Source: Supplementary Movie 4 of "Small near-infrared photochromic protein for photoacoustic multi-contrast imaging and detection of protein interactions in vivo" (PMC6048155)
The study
The authors develop light-switchable near-infrared proteins derived from a bacterial phytochrome, and a fast whole-body photoacoustic system (laser pulses in, ultrasound out) to image them deep in living mice. One probe, DrSplit, is the protein cut in two; one part is fused to FRB, the other to FKBP. Rapamycin makes FRB and FKBP bind, which is meant to bring the parts together.

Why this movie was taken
To test DrSplit in vivo. MTLn3 breast adenocarcinoma cells expressing DrSplit were injected into the liver of a nude mouse, and rapamycin was given (about 40-44 h before imaging in the matching experiment). Single panel: a cross-section of the anaesthetised mouse's trunk. Gray is background signal from blood, showing anatomy; colour overlay is signal assigned to the photoswitchable probe. Imaging light is 780 nm, which also acts on the probe's switching state; 630 nm light switches it the other way. Printed clock 0.05 to 10.00 s, 200 frames (20 per second). Scale bar 2 mm. The day after cell injection and the light timing within the clip are not stated.

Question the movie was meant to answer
After rapamycin, is there photoswitchable signal in the liver, where is it, and how does it behave over time?

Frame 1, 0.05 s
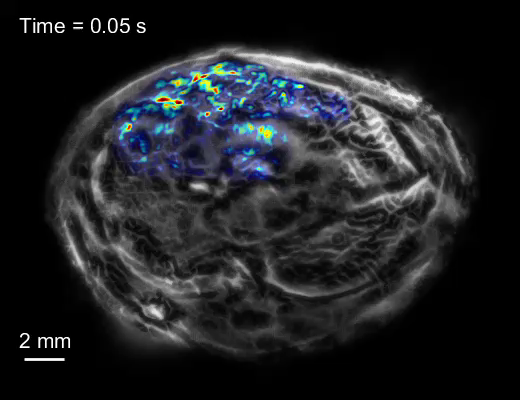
The system is a mouse liver seeded with MTLn3 breast cancer cells that carry the two halves of DrSplit. In these cells rapamycin should clamp FKBP to FRB, bringing the halves together into a phytochrome that can photoswitch. Bacterial phytochromes hold biliverdin, a product of heme breakdown. From other work, 630 nm light drives this family toward the Pfr form, which absorbs 780 nm strongly, and 780 nm light drives it back to Pr. Haemoglobin absorbs too but does not switch, so blood outlines the body wall and viscera while switching singles out the probe.

At the start, the switchable signal is already present: strong foci lie in the superficial liver beneath the body wall, with weaker patches deeper. This fits reconstituted DrSplit, at least partly in Pfr, in scattered groups of tumour cells, though light loss with depth may dim the deeper ones, and each patch is far larger than a cell. The adjacent viscera carry no probe signal, but the overlay may have been limited to the liver.

Rapamycin acted many hours ago, so the coming ten seconds should mainly test the chromophore's response to light, not assembly or tumour growth. Without a no-rapamycin control here, this frame alone cannot prove that FRB and FKBP have bound.

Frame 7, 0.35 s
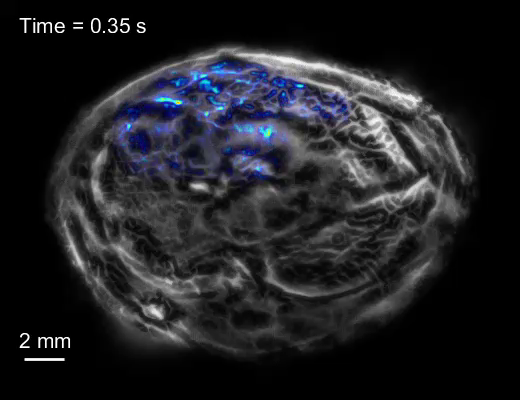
The DrSplit in the tumour cells is probably being driven from Pfr back to Pr by the 780 nm imaging light, so its biliverdin absorbs less of that light and makes less ultrasound. Probe strength, judged by how solidly the overlay covers the tissue, drops by about a quarter across the seeded liver within 0.3 s, yet the foci keep their places, so the chromophore is changing state while the cells stay put. In the paper's companion brain movie this opacity follows the plotted probe amplitude. Cell death, clearance or release of rapamycin from FRB and FKBP would be far too slow. Bleaching remains possible until the signal is seen to recover.

The loss starts at once and is steady, as expected for a two-state pool under constant light. The displayed intensity scale instead stays high until about 0.20 s and then drops more steeply, so its lag need not be chromophore behaviour. The superficial foci and the deeper patch beside the viscera each keep about 80% of their strength, so slower switching where tissue weakens the light is not evident here. The blood background stays constant, arguing against a general signal loss, unless it is a fixed reference image.

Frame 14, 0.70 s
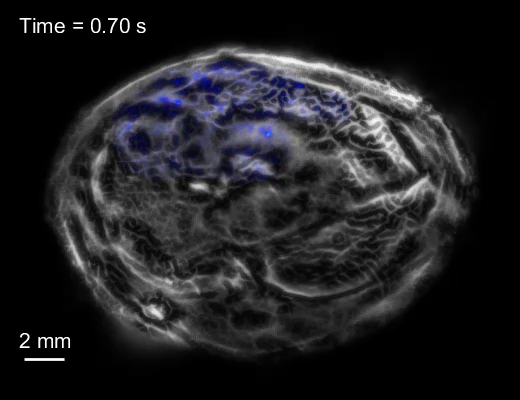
The reconstituted DrSplit in the tumour cells is probably about halfway through its conversion from Pfr, the form that absorbs 780 nm light strongly, to Pr. Probe strength keeps falling without a break, from about three quarters of its starting level at 0.35 s to about half at 0.70 s. The foci look nearly spent because the displayed intensity scale has dropped close to its floor by 0.55 s, but the overlay still covers them solidly enough to show that much probe remains convertible.

The strongest superficial focus and the deep patch beside the viscera have both kept a little under 60% of their starting strength. Probe under more overlying tissue is therefore switching at about the same rate as probe near the body wall, which suggests that 780 nm light is not much weaker there or that its effect is too small to see in these two foci.

The fainter signal across the liver could be unconverted Pfr in scattered cells, blur from the foci, or imperfectly removed blood signal. The foci have not moved and no signal has returned, so reversible switching is still unproven and bleaching is not excluded.

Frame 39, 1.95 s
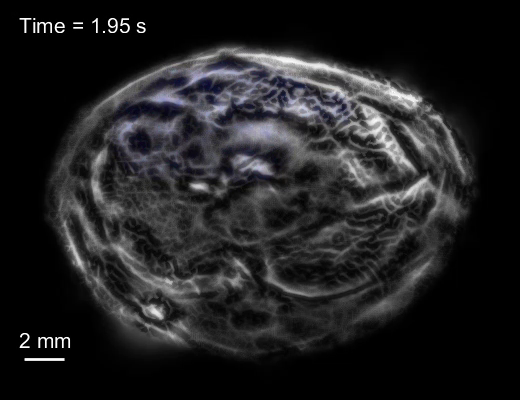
DrSplit in the seeded liver has probably converted most of its Pfr, leaving mainly Pr, which absorbs 780 nm light weakly. Probe strength falls from about half its starting level at 0.70 s to about a third at 1.10 s, a quarter at 1.55 s and a sixth at 1.95 s. A loss that slows as it proceeds is what a shrinking light-driven pool should give, and the superficial foci fade into a faint haze along the way.

The deep focus beside the viscera is the last to stay distinct, still clear at 1.10 s and only a trace at 1.55 s. It keeps slightly more of its starting strength than the strongest superficial focus at 1.10 s, by about five percentage points, but no longer does by 1.95 s. Weaker light at depth could give such a small, passing lead; so could the even tissue around this focus, which makes a faint remnant easier to pick out.

The haze left at 1.95 s covers the liver broadly rather than marking foci, so it may be residual blood signal or display processing as much as scattered probe. Nothing has recovered, so bleaching remains possible; a return after 630 nm light would be the decisive test.

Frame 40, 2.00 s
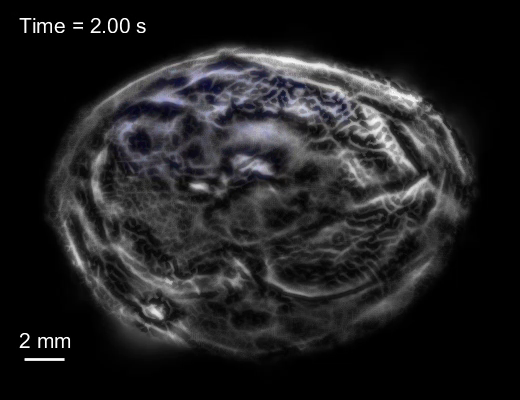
DrSplit in the seeded liver does not visibly change over this single 0.05 s step. The faint, broad haze is the same strength and in the same places, and neither the superficial foci nor the deep focus beside the viscera has reappeared. The same step during the steep early fall gave a clear loss, so the convertible Pfr pool is probably close to exhausted, or at a light-set balance in which 780 nm light weakly excites Pr and keeps a little Pfr in play.

The lack of recovery says little about bleaching. In related bacterial phytochromes Pr is usually the stable dark form, so switched molecules should stay in Pr until red light, such as 630 nm, drives them back. One short step also cannot separate a true plateau from the slow fade of the last half second.

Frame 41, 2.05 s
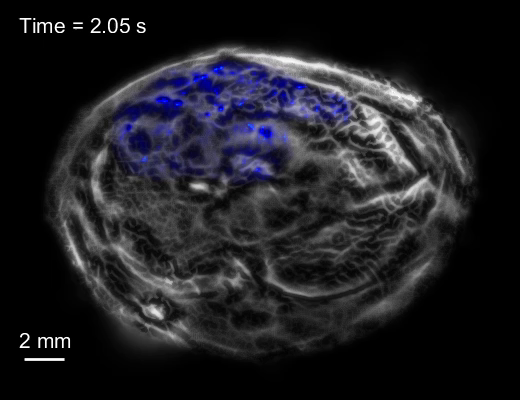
DrSplit in the tumour cells has probably been switched from Pr back to Pfr, restoring its strong absorption at 780 nm. Within one 0.05 s step the superficial foci and the deep focus beside the viscera reappear where they faded, and probe strength across the seeded liver, judged by how solidly the overlay covers it, returns to its level at 0.05 s. The blood background is unchanged. The displayed intensity scale is still low, so the foci look dim, but the recovery itself already appears complete.

The likely cause is 630 nm light. Superficial and deep foci return fully together, so its dose was probably large enough to reach the deeper cells too, perhaps delivered in a pause the clock does not count; related imaging of a phytochrome in mouse liver left the switching time out of its time course (PMC9120076).

Recovery to the starting level argues strongly against bleaching as the main cause of the earlier loss, unless the clip simply replays one cycle. New protein, fresh biliverdin or re-pairing of FRB and FKBP could hardly act this synchronously. The broad haze strengthens as well, so the haze I ascribed partly to blood probably includes some switchable signal, from scattered cells or blur around foci.

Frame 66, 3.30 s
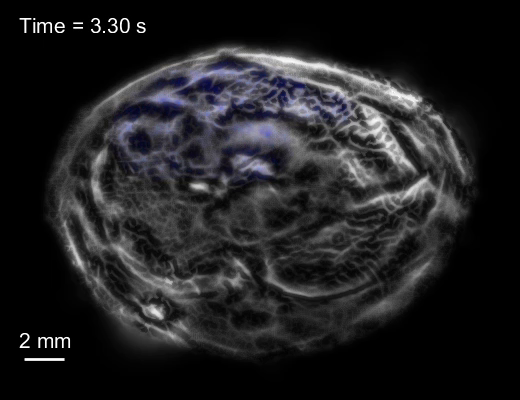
DrSplit in the seeded liver is probably being driven back to Pr by the 780 nm light from the moment imaging resumes. Probe strength is greatest at 2.05 s and falls steadily, to about half by 2.8 s and under a third by 3.30 s, the same pace as in the first decay. The foci do look brighter until about 2.30-2.35 s, because the displayed intensity scale climbs while the overlay itself is thinning. Since 780 nm light alone should only deplete Pfr, that climb is more likely processing than continuing conversion to Pfr.

The same superficial and deep foci light up as at the first peak, so the same groups of tumour cells probably hold intact probe that switches again. The intensity scale begins low here but high at the start of the clip, so this is not a simple replay.

The deep patch beside the viscera brightens again briefly near 2.65 s and leaves a trace at the end. Its strength falls to half at the same time as the superficial foci, and it keeps slightly more only late, about 30% against 23% at 3.30 s. Slower switching with depth is therefore at most a small effect.

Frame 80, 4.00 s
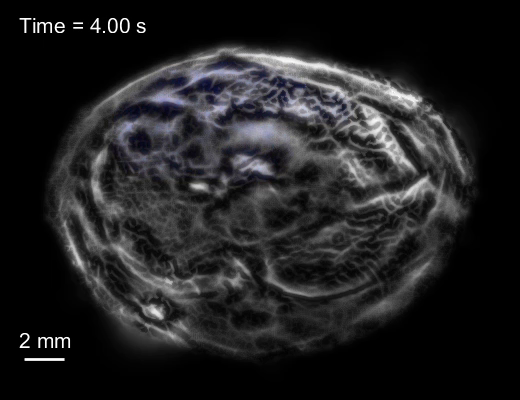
DrSplit in the seeded liver is probably finishing its second conversion from Pfr to Pr, as 780 nm light uses up the last molecules that absorb it strongly. Probe strength fades slowly and steadily over these 0.7 s, from just under a third of its level at 2.05 s to about a sixth, and has not recovered by 4.00 s.

The deep focus beside the viscera still stands out at 3.30 s, dims through about 3.65 s, and is almost lost in its surroundings by the end. Its small lead over the strongest superficial focus shrinks to almost nothing by 3.65 s, so this late remnant repeats the first cycle but is weak evidence that light lost with depth slows the probe.

The broad haze thins along with the focus, so part of it is probably switchable signal from scattered cells or blur. What remains at 4.00 s could be Pfr kept in a light-set balance, or blood signal not fully removed. The state resembles that at 2.00 s, just before the first recovery, so if the light cycle lasts about 2 s, another return should follow soon.

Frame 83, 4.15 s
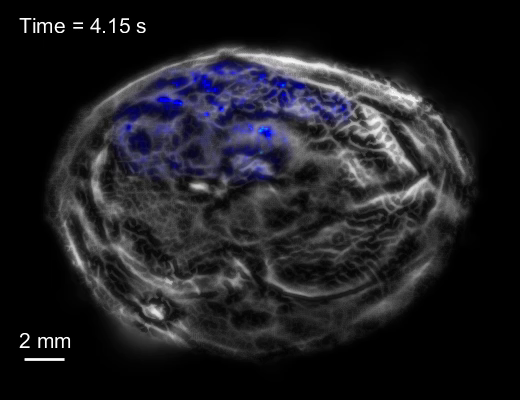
DrSplit in the seeded liver has probably been switched from Pr to Pfr for a second time, and the return I predicted arrives on schedule. Probe strength jumps back to its full earlier level across the liver in the single step to 4.05 s, exactly 2 s after the first recovery, so an external light cycle is probably setting the timing, most likely 630 nm pulses. The same superficial foci and the deep focus beside the viscera reappear in place, as expected if the same groups of tumour cells hold probe that survives repeated switching.

After the jump the 780 nm light is probably already driving the probe back to Pr, since overlay strength slips by about a tenth from 4.05 to 4.15 s. The foci nevertheless look a little brighter at 4.15 s, the deep one most of all, because the displayed intensity scale has begun to climb as it did after the first recovery. The deep focus loses overlay strength at the same rate as the superficial ones over these steps, so its brief lead on the display says little about how much probe it holds or how fast it converts.

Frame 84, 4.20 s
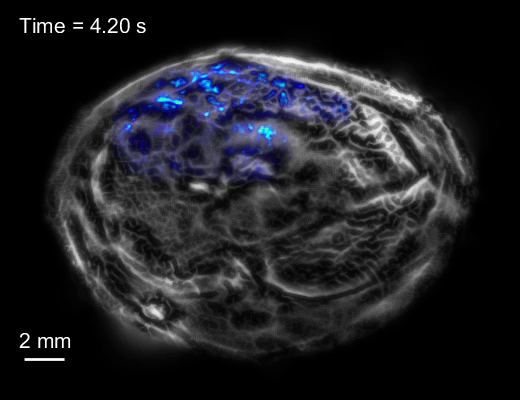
DrSplit in the tumour cells is probably drifting from Pfr toward Pr under the 780 nm light, although the foci look much brighter than one step earlier. Superficial foci beneath the body wall and the deep focus beside the viscera climb together on the displayed intensity scale, but the overlay covering them does not strengthen: it slips slightly and is now about 11% below its level at 4.05 s. New Pfr should raise both, so this surge is probably processing rather than a burst of conversion by 630 nm light.

The strongest superficial focus now roughly matches the deep one on the display. The deep lead I noted at 4.15 s was therefore brief. Focus order on this scale can change from one step to the next while the probe underneath loses strength at the same pace in both places, so it should not be read as a difference between the cells.

The same sites stay lit in place over an unchanged blood background, as expected for probe held within fixed groups of tumour cells.

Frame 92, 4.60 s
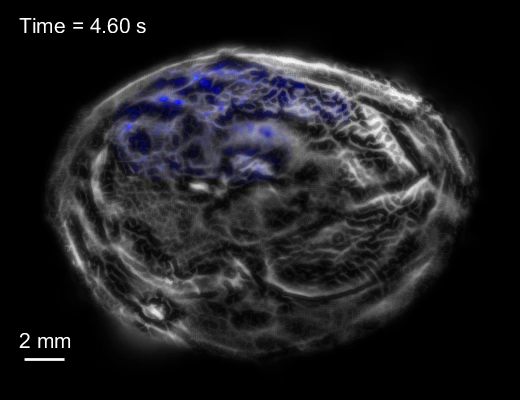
DrSplit in the tumour cells is probably being driven from Pfr to Pr throughout this interval by the 780 nm light. Probe strength falls steadily, from about nine tenths of its level at 4.05 s to just under six tenths at 4.60 s. The foci still climb on the displayed intensity scale until about 4.30-4.35 s, begin to dim by 4.40 s and look nearly spent at 4.60 s, but more than half the recovered strength remains, so the probe is further from exhaustion than it appears.

The superficial foci and the deep focus beside the viscera stay in place, so the same cell groups still carry probe that switches. Each keeps about 60% of its starting strength at 4.60 s, which gives no sign that depth slows the early conversion. The deep focus reaches a higher value on the scale here than in the previous cycle without a stronger overlay, so its prominence need not mean more Pfr.

Small patches deeper in the liver also brighten and fade, so some of that signal probably comes from switching probe rather than blood.

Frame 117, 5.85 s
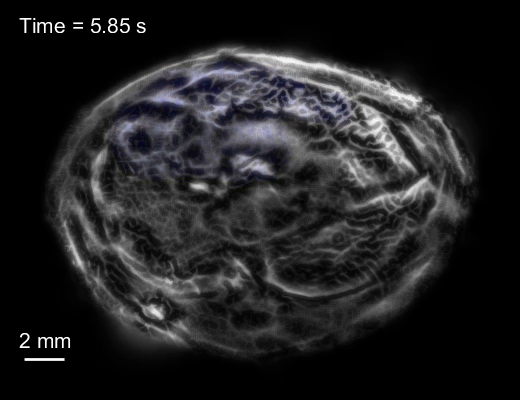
DrSplit in the seeded liver is probably running down its third pool of Pfr, as 780 nm light returns the remaining strongly absorbing molecules to Pr. Probe strength falls smoothly from just under six tenths of its level at 4.05 s to half by 4.80 s, a third by 5.25 s and under a fifth by 5.85 s, with no recovery. The superficial foci blend into haze by about 5.25 s.

The deep focus beside the viscera is among the most distinct by 5.00 s and fades into its surroundings between 5.25 and 5.45 s. A late deep remnant has now appeared in all three decays, so it is unlikely to be noise, but its advantage is small: about 40% of starting strength against 34% in the strongest superficial focus at 5.00 s, and none by 5.45 s. Slightly weaker light at depth, a small share of slower molecules, or simply the even tissue around it could explain that.

The haze again settles near its earlier low level, consistent with a repeated light-set balance plus some residual blood signal. If the 2 s cycle holds, recovery should begin near 6.05 s.

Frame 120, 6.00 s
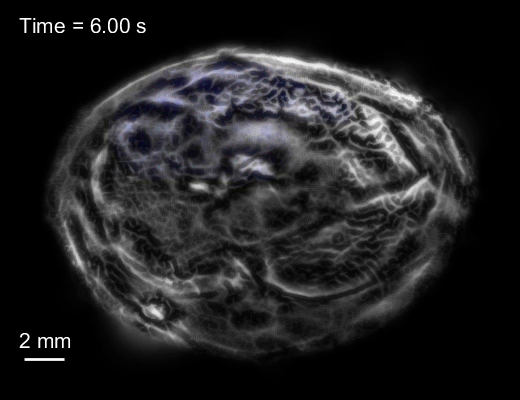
DrSplit in the seeded liver is probably near the end of its third conversion, with most molecules in Pr and only a little Pfr left for 780 nm light to remove. Over these 0.15 s the broad haze thins very slightly, mostly in the deeper liver around the viscera, while the faint superficial signal beneath the body wall barely changes. No focus has reappeared.

The probe shows no gradual return before the expected recovery at 6.05 s. That argues against spontaneous reversion of Pr to Pfr and fits recovery that waits for a light trigger, probably 630 nm. In related work Pr is the stable dark form of the parent phytochrome, so no return in the absence of red light is what its chemistry predicts (PMC6408446).

The continued slow thinning means a true light-set balance has not quite been reached, and the remaining superficial haze could still be residual blood signal.

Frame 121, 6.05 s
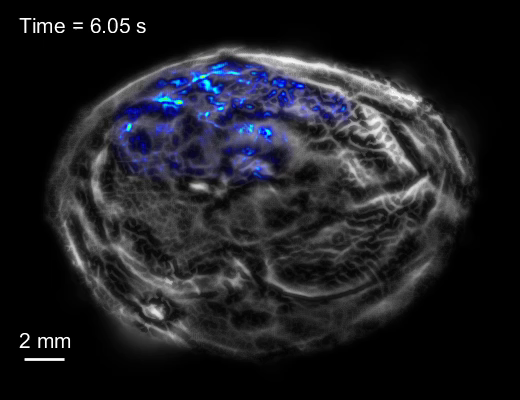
DrSplit in the tumour cells has probably been switched from Pr to Pfr for a third time, restoring strong 780 nm absorption. Many foci return across the liver in one 0.05 s step, exactly 2 s after the second recovery began, while the blood background stays constant. An external light cycle, most likely 630 nm, explains this timing far better than anything the cells could do themselves.

Probe strength returns to the same level as after the first two recoveries, within about 3%, both beneath the body wall and deeper beside the viscera, so probe there has remained switchable without measurable loss. More foci stand clear of the haze than at the second recovery, and the strongest superficial ones already exceed the deep ones. Because the overlay is no stronger than before, that clarity comes from the displayed intensity scale starting higher, not from more Pfr.

Some superficial foci follow bright, vessel-like lines while others fill the dark gaps between them. Across the liver, probe strength shows almost no correlation with the blood background, so tumour cells may lie both beside vessels and in the tissue between, and leftover blood signal is unlikely to account for the main pattern.

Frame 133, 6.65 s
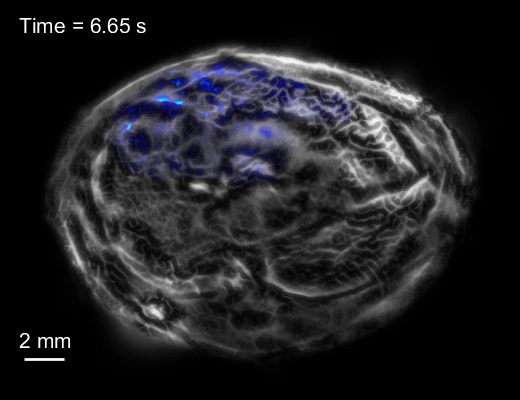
DrSplit in the tumour cells is probably being driven from Pfr back to Pr for the fourth time, starting as soon as 780 nm imaging resumes. Probe strength falls steadily from its level at 6.05 s to about 80% at 6.30 s and just under 60% at 6.65 s. The foci look brightest at about 6.25-6.35 s because the displayed intensity scale climbs over the same period, but the overlay is already thinning, so that peak does not show continuing conversion to Pfr.

Every group fades in place, so the same cells still hold probe that switches after three recoveries.

The deep foci beside the viscera stay well below the strongest superficial ones on the scale. In overlay strength the deep focus keeps about 57% of its starting level at 6.65 s, against about 63% for the strongest superficial focus and the one toward the flank, so depth gives no sign of slower early conversion. The flank focus and the one along the vessel-like line stand out longest here, which probably reflects their strength on the display more than slower switching.

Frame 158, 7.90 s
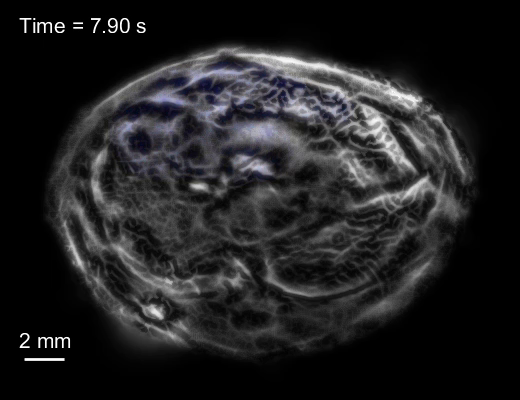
DrSplit in the seeded liver is probably using up its fourth pool of Pfr, as 780 nm light returns the remaining molecules to weakly absorbing Pr. Probe strength falls smoothly from just under 60% of its level at 6.05 s to under half at 6.85 s, a third by 7.25 s, a quarter at 7.50 s and a sixth at 7.90 s, with no recovery. The superficial foci lose their contrast early and are little more than haze by 7.05 s.

The deep focus beside the viscera is still discernible at 7.25 s, faint by 7.50 s and lost by 7.90 s. This is the fourth decay with a late deep remnant. Its lead is again small, about 32% of starting strength against 25% in the strongest superficial focus at 7.25 s, and is gone by 7.90 s. Slightly weaker light could cause it, but the fall to half strength takes about the same time in both places.

By the end, the haze around the deep focus has broken into faint patches while superficial haze remains. The deep haze was therefore probably partly switchable probe; the superficial remainder could be light-maintained Pfr or blood signal.

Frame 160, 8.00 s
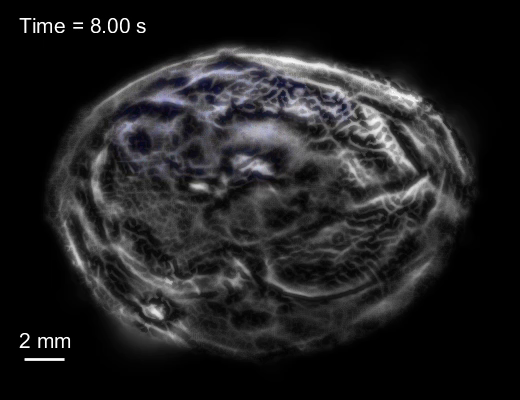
DrSplit in the seeded liver is probably near the end of its fourth conversion, with nearly all the switchable molecules in Pr and little Pfr left for 780 nm light to remove. Over these 0.10 s the haze thins slightly, mainly in the deeper liver around the viscera, and no focus reappears. The fourth cycle thus ends like the third, without an early return, which again suggests that the probe waits for a light trigger, probably 630 nm, rather than reverting to Pfr by itself.

The superficial remainder fills dark gaps between vessels as well as lying along vessel-like lines. Blood left over from subtraction should be strongest where the blood background is strong, but a faint overlay also shows better over dark tissue, so the pattern cannot separate residual blood from light-maintained Pfr or blur from nearby foci. If the 2 s cycle holds, recovery should begin at about 8.05 s.

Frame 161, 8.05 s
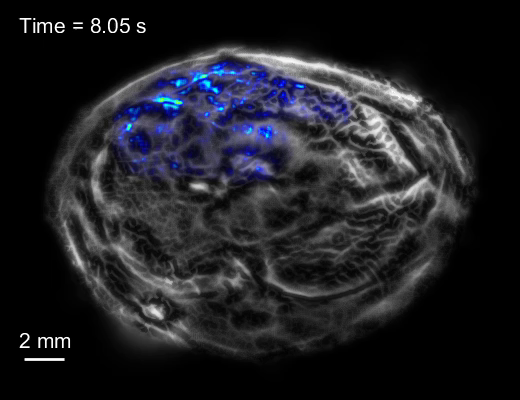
DrSplit in the tumour cells has probably been switched from Pr to Pfr for a fourth time, as 630 nm light restores its absorption at 780 nm. The return comes on the predicted step, 2 s after the third, with many foci rising from haze together while the blood background stays constant. Probe strength regains its full earlier level within this one step, so conversion probably happened in a pause the clock does not count rather than under the imaging light.

The strongest foci lie in the superficial liver beneath the body wall, some along vessel-like lines and others in the gaps. Those beside the viscera return at the same moment but weaker, through less probe or light lost with depth. They too regain their own earlier strength, so incomplete switching there is a less likely reason.

Several gaps that held haze at 8.00 s now contain distinct foci, so some of that haze was probably switchable probe.

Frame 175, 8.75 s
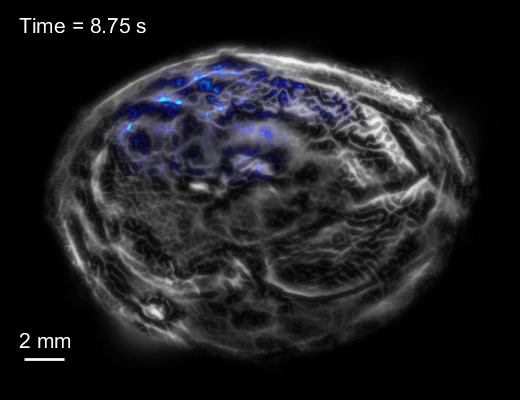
DrSplit in the tumour cells is probably being driven from Pfr back to Pr by the 780 nm light from the first step after its recovery. Probe strength falls steadily from its level at 8.05 s to just over 80% at 8.30 s and a little over half at 8.75 s. The foci look brightest near 8.30 s because the displayed intensity scale climbs, as after each earlier recovery, while the overlay beneath is already thinning. The recovery was therefore probably complete at 8.05 s.

The same superficial and deep groups fade in place. Probe strength at the start of this decay matches the earlier ones within about 3%, so four recoveries have caused no measurable bleaching.

The deep foci beside the viscera look dim at 8.75 s, but the strongest of them keeps about 52% of its starting strength, against 58% in the strongest superficial focus. Slower switching with depth again fails to describe the early decay; any lasting deep remnant should show only later.

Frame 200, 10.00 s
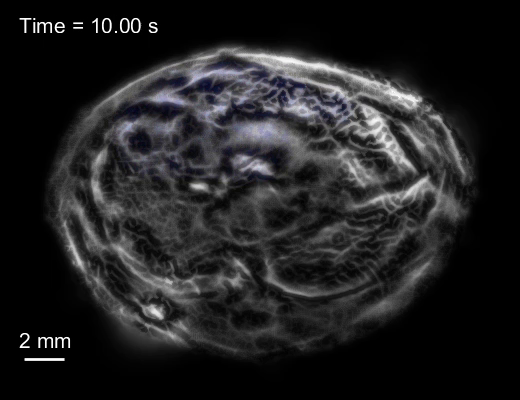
DrSplit in the seeded liver is probably exhausting its fifth pool of Pfr, as 780 nm light leaves most of it in weakly absorbing Pr. Probe strength falls smoothly from a little over half its level at 8.05 s to about 40% at 8.95 s, a third at 9.15 s and 15% at 10.00 s. A superficial focus along a vessel-like line still stands out at 8.95 s, and the superficial foci sink into haze by 9.15-9.35 s.

The deep focus beside the viscera is slightly the more distinct by 9.35 s and only a trace by 9.60 s. A late deep remnant thus appears in all five decays, but its lead is only about six percentage points of starting strength. Since deep and superficial probe take about the same time to lose half their strength, weaker light at depth is at most a minor influence.

Over ten seconds the same liver sites switched through four recoveries, each back to the same strength, which fits intact, reconstituted probe in tumour cells and argues against strong bleaching. The movie cannot show that rapamycin caused the reconstitution; that needs a no-rapamycin control.

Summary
MTLn3 tumour cells in the mouse liver carry the two halves of DrSplit, which rapamycin should join through FRB and FKBP. The joined phytochrome uses biliverdin to switch between Pfr, which absorbs 780 nm light strongly, and Pr, which absorbs it weakly. Blood absorbs without switching and outlines the anatomy; haemoglobin stayed flat in the paper's first movie.

Probe strength, judged by how solidly the overlay covers the tissue, was high at 0.05 s and fell smoothly to about half by 0.75 s and a sixth by 2.00 s, probably as the imaging light converted Pfr to Pr. It returned to its full level in single 0.05 s steps at 2.05, 4.05, 6.05 and 8.05 s, and each time began falling at once, ending faint at 10.00 s. The same liver sites took part in all five decays and four recoveries. The fixed 2 s period points to an external light cycle, probably 630 nm light given in a pause the clock omits. Assembly of the halves and tumour growth are too slow to explain it. The foci seem to brighten for about 0.25 s after each recovery, but only on the displayed intensity scale, so this is probably processing.

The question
The movie answers this partly. It shows clearly that switchable signal is present in the liver after rapamycin: foci at 0.05 s fade by 2.00 s and return in place at 2.05 s, with repeats through 8.05 s and a faint end at 10.00 s. The strongest foci lie in the superficial liver beneath the body wall, with weaker groups beside the viscera. Probe strength at the start of the five decays agrees within about 3%, so bleaching is not measurable.

The movie does not show that rapamycin caused reconstitution, since it has no untreated control. Absence of signal outside the liver proves little, because the overlay stops at a fixed, partly straight boundary and was probably restricted to a chosen region. Light timing is inferred from the cycle.

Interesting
First, probe at different depths loses half its strength in nearly the same time, about 0.65-0.9 s, when foci of equal strength are compared. The deep focus beside the viscera does keep a few percent more than the strongest superficial one late in every decay, at roughly 1.1-1.3 s into each cycle. Confidence is good for the pattern, low for its cause: slightly weaker light, or a few slower molecules. Varying the 780 nm dose, and measuring the same cells in a dish, would separate these.

Second, reconstituted DrSplit loses half its strength in about 0.75 s, somewhat faster than the uncut protein in the paper's brain-tumour movie, about 0.95 s by the same measure. The split protein might switch faster, or the liver might simply receive more 780 nm light. Confidence is low; both proteins in one tube under the same light would decide.

Third, some superficial foci follow vessel-like lines while others fill the gaps, and probe strength hardly correlates with the blood background. Tumour cells may grow both beside vessels and in the tissue between. Confidence is low, because blur and display could mislead. Liver sections stained for tumour cells and endothelium, matched to the imaging plane, would test it.

